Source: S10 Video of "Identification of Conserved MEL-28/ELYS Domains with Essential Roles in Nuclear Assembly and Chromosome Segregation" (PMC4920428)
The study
The authors express full-length, truncated or mutated versions of the nucleoporin MEL-28 fused to GFP in C. elegans, and film live embryos to test what each part of the protein does. Parallel work uses human ELYS in HeLa cells.

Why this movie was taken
It tests the AT-hook domain, a predicted DNA-binding region at the C-terminal end. Both early embryos express GFP::MEL-28 1-1629, which lacks both AT-hook motifs; the GFP signal reports where this truncated protein is. Top: control embryo from a heterozygous mel-28/+ mother, with untagged normal MEL-28 also present. Bottom: embryo from a homozygous mel-28(t1684) mother (strong loss-of-function allele), without normal MEL-28. Left: GFP by confocal microscopy (grey); right: apparently the matching transmitted-light (DIC) image. Frames every 3 s for 32 min, playback 60x; many file frames seem duplicated. The top panels are black by the end of the file. No clock or scale bar is printed.

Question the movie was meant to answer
Where does MEL-28 lacking its AT hooks localise through the cell cycle, and how do nuclei and cell divisions proceed with and without normal MEL-28?

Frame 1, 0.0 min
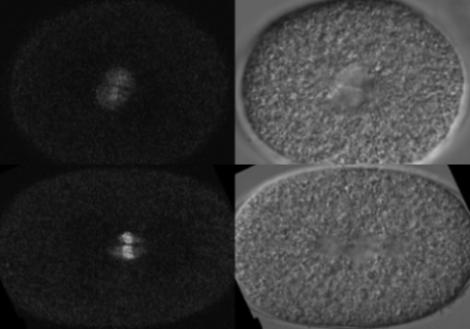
Both embryos are *C. elegans* zygotes running on maternal supplies, so the mother's genotype decides which MEL-28 they contain. Normally the egg and sperm pronuclei meet, centre and rotate with their centrosomes, and the first spindle then forms along the long axis. In other work, MEL-28 sits at nuclear pores and in the nucleoplasm in interphase, leaves the envelope for kinetochores early in prophase as chromosomes condense [PMC10355831], and binds chromatin in anaphase to start pore assembly as nuclei reform [PMC7764596]. The experiment asks which of these steps need the AT hooks, and whether the truncated protein can support them alone.

The control zygote is in late prophase, just before nuclear envelope breakdown. Its two large pronuclei are pressed together at the centre, with a distinct boundary between them in DIC that lies roughly along the long axis. Truncated MEL-28 fills both pronuclei without a clear rim and is already brighter in patches inside each, probably condensing chromosomes. It can therefore enter nuclei when normal MEL-28 is present, and the missing rim fits the stage.

The zygote without normal MEL-28 has no clear pronuclear outlines. Its GFP marks two small, bright masses, probably the separate parental chromatin sets, with a faint spindle-shaped haze and smooth centrosome-like zones on either side. It has probably already entered mitosis, though abnormally small pronuclei cannot be excluded from this frame alone.

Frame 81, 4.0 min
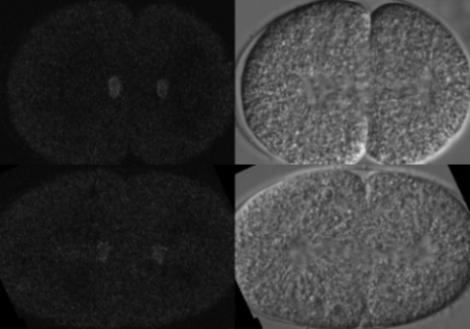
Both zygotes complete mitosis and divide into a larger anterior and a smaller posterior cell. In the control, truncated MEL-28 leaves the dissolving pronuclei and gathers on a single metaphase plate with faint spindle signal. In the zygote without normal MEL-28, two chromatin masses merge into one plate, so it was already in mitosis at the start; small pronuclei before that remain possible. Anaphase begins at 1.6 min in both, probably because the recordings were aligned there, so first-cycle timing cannot be compared. The tilting axis between the sets suggests spindle rocking by cortical pulling forces. Depleting MEL-28 blocks chromosome congression and spindle formation [PMC3887534], so truncated protein probably supports both here, and the AT hooks are dispensable for mitotic targeting.

Holding on to anaphase chromosomes is different. Truncated MEL-28 drops to about a fifth of its metaphase peak in the control by 2.6 min and to about a quarter without normal MEL-28 by about 3.5 min, whereas full-length GFP::MEL-28 in a companion movie stays bright through anaphase and telophase. The AT hooks are therefore probably needed for chromatin binding at this stage, though that comparison crosses embryos.

The control signal then returns as compact ovals, consistent with recruitment to reforming nuclei. Without normal MEL-28, only faint, ragged patches are present at 4.0 min, suggesting poor or slower reassembly.

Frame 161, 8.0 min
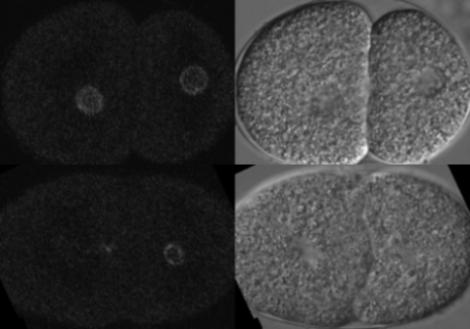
The control's daughter nuclei have rebuilt working envelopes. Their compact ovals gain a rim of truncated MEL-28 by about 5 min and swell into large round nuclei, mostly by 6.7 min, then move away from the cleavage plane, probably with their centrosomes. The protein marks both the rim and the interior. The AT hooks are therefore not needed to reach the nuclear periphery when normal MEL-28 is present, and the swelling implies active import through new pores.

Without normal MEL-28, truncated protein still collects around chromatin, but the nuclei form late and small. The posterior cell builds an irregular, beaded ring from about 4.6-5.0 min that becomes rounder, yet is only about three-quarters of the control's diameter at 8 min. The anterior cell builds a small, lumpy ring too, clearest at 6.2-6.4 min, which otherwise shows as a faint spot beside a smooth zone that is probably its centrosome region; the nucleus is probably drifting in and out of the focal plane. The beaded rims suggest patchy recruitment. Too few functional pores and weak import probably explain the poor expansion.

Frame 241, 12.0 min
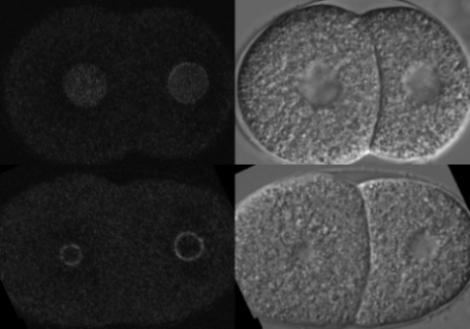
Control nuclei keep growing, and the truncated protein shifts from rim to interior. The anterior nucleus loses its distinct rim by about 10 min, the posterior one by about 12 min. The diffuse pattern matches the pronuclei before breakdown, and normal MEL-28 leaves the envelope early in prophase [PMC10355831], so both nuclei are probably approaching mitosis with the anterior cell ahead, as is normal at this stage. Full-length protein in a companion movie makes the same shift, so it does not need the AT hooks.

Without normal MEL-28, the posterior nucleus enlarges slowly. The anterior nucleus comes back into focus, first as a hazy patch at about 10 min, then as a small ring from 10.7 min, so truncated protein keeps its rim position in both cells.

Both nuclei remain smaller than the control's, about 85% of its diameter in the posterior cell and about 60% in the anterior. Their interiors hold no more GFP than the cytoplasm, whereas the control's interiors hold clearly more. Poor import probably limits growth and nucleoplasmic GFP; alternatively, without untagged competitors, more truncated protein may occupy the envelope. The AT hooks are thus dispensable for rim targeting, but apparently not for rapid nuclear expansion.

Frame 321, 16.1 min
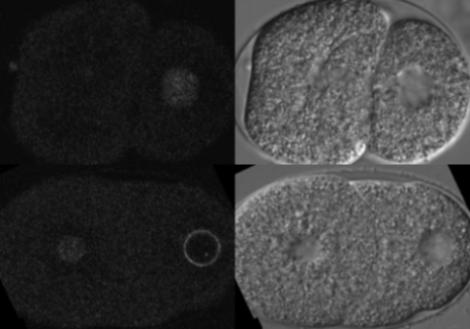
The control's anterior cell enters mitosis first, the usual order at this stage. Its nucleus blurs at about 13.4 min, then GFP condenses into a compact mass by 14.0 min as the envelope breaks down. That mass shrinks and dims to a trace by 16.1 min, while the cell changes shape and pulls off the eggshell anteriorly, probably in anaphase or early cytokinesis. The posterior nucleus persists, but GFP inside it becomes patchy and its edge frays, suggesting condensing chromosomes and imminent breakdown.

Without normal MEL-28, the anterior cell lags: its nucleus is still widening at 13-14 min and gives up its rim for weak interior signal by about 14 min, some 4 min after the control's did. It shrinks to a compact diffuse patch by 16.1 min, perhaps just entering mitosis. The delay is therefore already present when MEL-28 leaves the envelope, before chromosomes condense; slow import or slow replication could cause it. The posterior nucleus keeps a sharp rim while swelling to control size and moving toward the posterior pole, so its expansion is slow, not absent. Its interior stays at cytoplasmic GFP level apart from an occasional dot, so size and nucleoplasmic MEL-28 come apart. The boundary between the cells fades in DIC, through focus, tilt or possibly a failing division.

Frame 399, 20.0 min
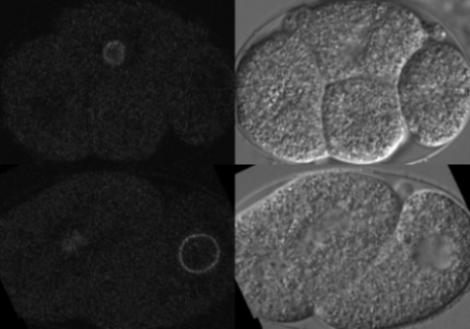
Normal MEL-28 supports a complete second round of division: the control reaches four cells. Its anterior cell cleaves, and truncated MEL-28 returns first in the future dorsal daughter (ABp), as a small patch from 16.3 min that becomes a growing ring, then at about 17.5 min in its sister (ABa), which leaves the focal plane. The posterior cell condenses its GFP into a plate, separates it into two parallel sets at 18.0 min, and divides into EMS and P2 by 20.0 min. The fading in anaphase and return on daughter nuclei repeat the first cycle.

Without normal MEL-28, the anterior cell enters mitosis about 3 min late. GFP condenses from about 16.7 min into a bright, irregular mass by 17.3 min. From about 19.2 min it dims and becomes drawn out along the spindle axis as the cell changes shape, probably in anaphase, though I see no two separate sets. Poor separation could explain that, as could a tilted plate. The posterior nucleus, now at least as large as the control's was, keeps its rim and dark interior, so size alone does not restore nucleoplasmic GFP. The boundary between the two cells is again distinct, so the first division had not failed.

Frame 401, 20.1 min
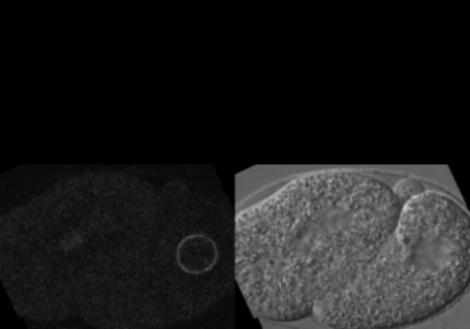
The embryo without normal MEL-28 barely advances over these few seconds. The control's record stops here with four cells, so its panels going black is not a biological event, and from now on there is no side-by-side comparison.

The anterior cell is still in mitosis. Its truncated MEL-28 remains a single faint patch, perhaps slightly more elongated, beside a smooth, granule-free zone that is probably part of the spindle. I still cannot see two separating chromatin sets, so anaphase remains a guess.

The posterior nucleus keeps its continuous rim and dark interior, so its envelope is intact. The control's posterior cell had already divided by this time, so this cell is delayed by several minutes too. The anterior cell still goes first, so the normal order survives. Slow import of mitotic regulators could explain the delay, as could a DNA-damage or replication checkpoint; the frames cannot distinguish them.

The small rounded body in the cleft between the cells, now clearer, is probably a polar body coming into focus.

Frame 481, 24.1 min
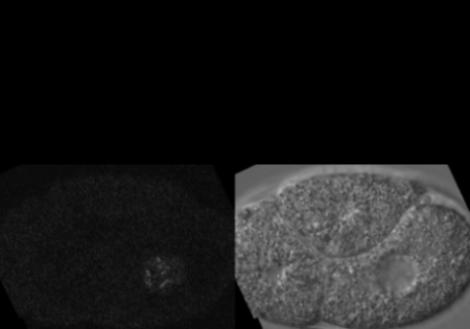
The embryo without normal MEL-28 completes its anterior division about 4 min later than the control, confirming my guess of mitotic exit. A furrow cuts in from about 20.7 min and separates two daughters by about 22-23 min. The fading GFP never resolves into two clean anaphase sets; two very faint patches flank the furrow by 21.2 min. Truncated MEL-28 returns at 22.1 min and outlines two small rings, one per daughter, by 22.7 min, so it again reaches reforming nuclei without AT hooks. These nuclei sit unusually close to the new boundary, perhaps through incomplete chromosome separation or weak attachment to centrosomes, which detach from the male pronucleus in *mel-28* mutants [PMC3887534]. Their signal fades by 24.1 min, possibly by leaving focus.

The posterior nucleus enters prophase. GFP puncta appear inside from about 20.5 min, the rim is lost by about 22.4 min, and the puncta sharpen into dots and short threads. Truncated MEL-28 is therefore probably moving from pores onto condensing chromosomes, likely kinetochores, which run along holocentric *C. elegans* chromosomes. The nucleus also moves back toward the cell's middle, probably carried by its centrosomes. DIC still shows a smooth round nucleus, which fits other work in which MEL-28 leaves the envelope early in prophase, before most other pore proteins [PMC10355831].

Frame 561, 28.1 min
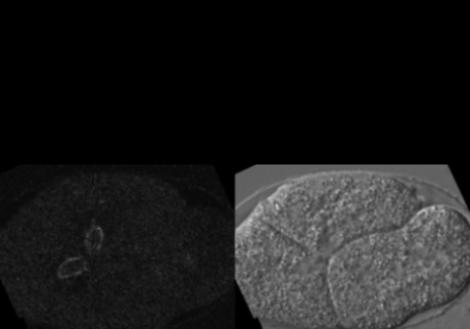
The posterior cell without normal MEL-28 completes an orderly mitosis up to anaphase. Its GFP threads thicken at 24.7 min, gather into a ragged plate as the nuclear outline dissolves by 25.4 min, tighten by 26.7 min, and split into two parallel sets at 27.4 min. The metaphase plate looks double-lined, fitting kinetochores on both faces, so AT hooks seem dispensable for this loading. The signal then falls to about a quarter within a minute, by 28.1 min, repeating the loss from anaphase chromosomes, while the cell indents on both sides, probably starting cytokinesis.

This anaphase comes about 9 min after the control's, and some 7 min after the anterior furrow, against roughly 2 min in the control. Nearly all the delay arose before prophase: the rim was lost about 10 min late, but rim loss to anaphase took about 5 min, as in the control. That points to replication or prophase entry rather than spindle assembly. In other work, replication checkpoint activation delays the posterior cell more strongly [PMC5058509], so that explanation gains support, though slow import remains possible.

The anterior daughters' nuclei return, so their earlier fading was probably focus. Their rims open slowly, but they stay small, dark inside, elongated and beside the shared boundary.

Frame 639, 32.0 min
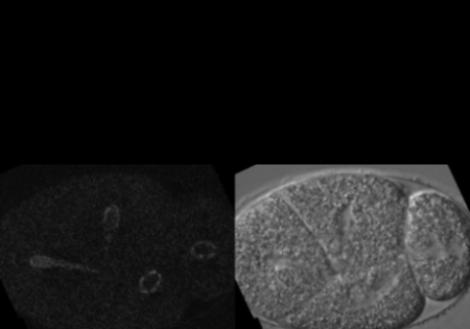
The embryo without normal MEL-28 reaches four cells by about 29.4 min, some 9 min after the control, as the posterior cell's furrow closes to form EMS and P2. Truncated MEL-28 strengthens again at 28.7 min as two faint patches, which become small, dark-centred rings by 29.2-29.4 min and then widen. Envelope targeting without AT hooks thus repeats in this division, sooner after anaphase than in this embryo's first division. These nuclei are well separated and have no visible tails.

The anterior daughters' nuclei move away from their shared boundary but stay tethered. From about 29.4 min a thin GFP-positive tail runs from each nucleus, and by 29.6-30.0 min the two form a nearly continuous bent strand that meets at one end of that boundary. By 32.0 min both tails persist and point to the same spot, the anterior one longer and brighter. This supports incomplete chromosome separation: centrosomes probably pull on nuclei joined by a chromatin bridge coated with envelope or pore proteins, although envelope stretching alone could look similar. In other work, such bridges in early embryos follow incomplete replication or poor condensation and end at the midbody between the daughters [PMC5820297]. The anterior nucleus also gains diffuse interior GFP, a change that preceded mitosis earlier, but I see no condensation yet.

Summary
MEL-28 normally joins pores and kinetochores by turns and helps rebuild nuclei after mitosis. In the control, truncated MEL-28 fills the late-prophase pronuclei (0.0 min), gathers on the metaphase plate, nearly leaves the chromosomes in anaphase (2.6 min) and returns on compact daughter nuclei by 4.0 min. These swell, show a rim from about 5 min and then fill with GFP. The anterior cell enters mitosis at about 14 min, the posterior cell reaches anaphase at 18.0 min, and four cells exist by 20.0 min.

Without normal MEL-28, chromosomes still align and separate at 1.6 min (the recordings seem aligned at this anaphase), but nuclei reform slowly as small, dark-centred rings. The posterior nucleus reaches control size by about 16 min. The anterior cell condenses its GFP from about 17 min and cleaves by 22-23 min. The posterior cell enters prophase from about 20.5 min, reaches anaphase at 27.4 min and divides by about 29.4 min. Its daughters' nuclei separate cleanly, whereas the anterior daughters' nuclei are joined by a thin GFP-positive strand from about 29.6 min, and both still carry tails at 32.0 min.

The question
The movie answers localisation fairly clearly. Without AT hooks, MEL-28 reaches the nuclear periphery (8.0, 20.0, 32.0 min) and condensing chromosomes (24.1 min), then the metaphase plate (26.7 min), even without normal MEL-28. It falls to about a quarter or less of its metaphase peak in anaphase in both zygotes (2.6-3.5 min), and drops similarly in both posterior cells (about 18.5 and 28.1 min), while full-length protein in a companion movie stays on the chromosomes. The AT hooks therefore probably hold MEL-28 on anaphase chromatin, when pore assembly is normally started [PMC7764596]. Kinetochore binding is probable but has no marker here.

It answers function partly. Truncated protein alone permits divisions, but nuclear reformation and growth are slow (8.0 min), the second divisions are late (20.0 min), and anterior daughter nuclei stay tethered (32.0 min). It therefore does not fully replace normal MEL-28. One embryo per condition, one focal plane and no full-length rescue in the mutant leave open whether missing AT hooks, low expression or individual variation is responsible.

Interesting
1. The anterior daughters' nuclei trail tails that meet at one end of their shared boundary (29.6-32.0 min). A chromatin bridge from under-replicated or poorly condensed DNA could tether them, or the envelope alone may stretch. The shape is clear, the cause uncertain. Histone-mCherry with a lamin marker would distinguish these.

2. Compared at the same stage, loss of the rim before mitosis, the posterior cell is about 10 min late (22 against 12 min) and the anterior about 4 min (14 against 10 min). The posterior cell then takes 5-6 min to anaphase in both embryos, so its delay lies before mitosis. Checkpoint signalling or slow import of mitotic regulators could cause this; I am moderately confident in the asymmetry. Depleting ATL-1 or CHK-1 and timing both cells, alongside an import reporter, would test it.

3. The posterior nucleus reaches control size yet holds no more GFP inside than the cytoplasm (20.0 min), so expansion and nucleoplasmic MEL-28 can separate. Truncated protein may fill envelope sites left by normal MEL-28, or its import may be poor. The pattern is clear, its meaning open. Photobleaching and an NLS reporter, with expression levels matched, could separate these.

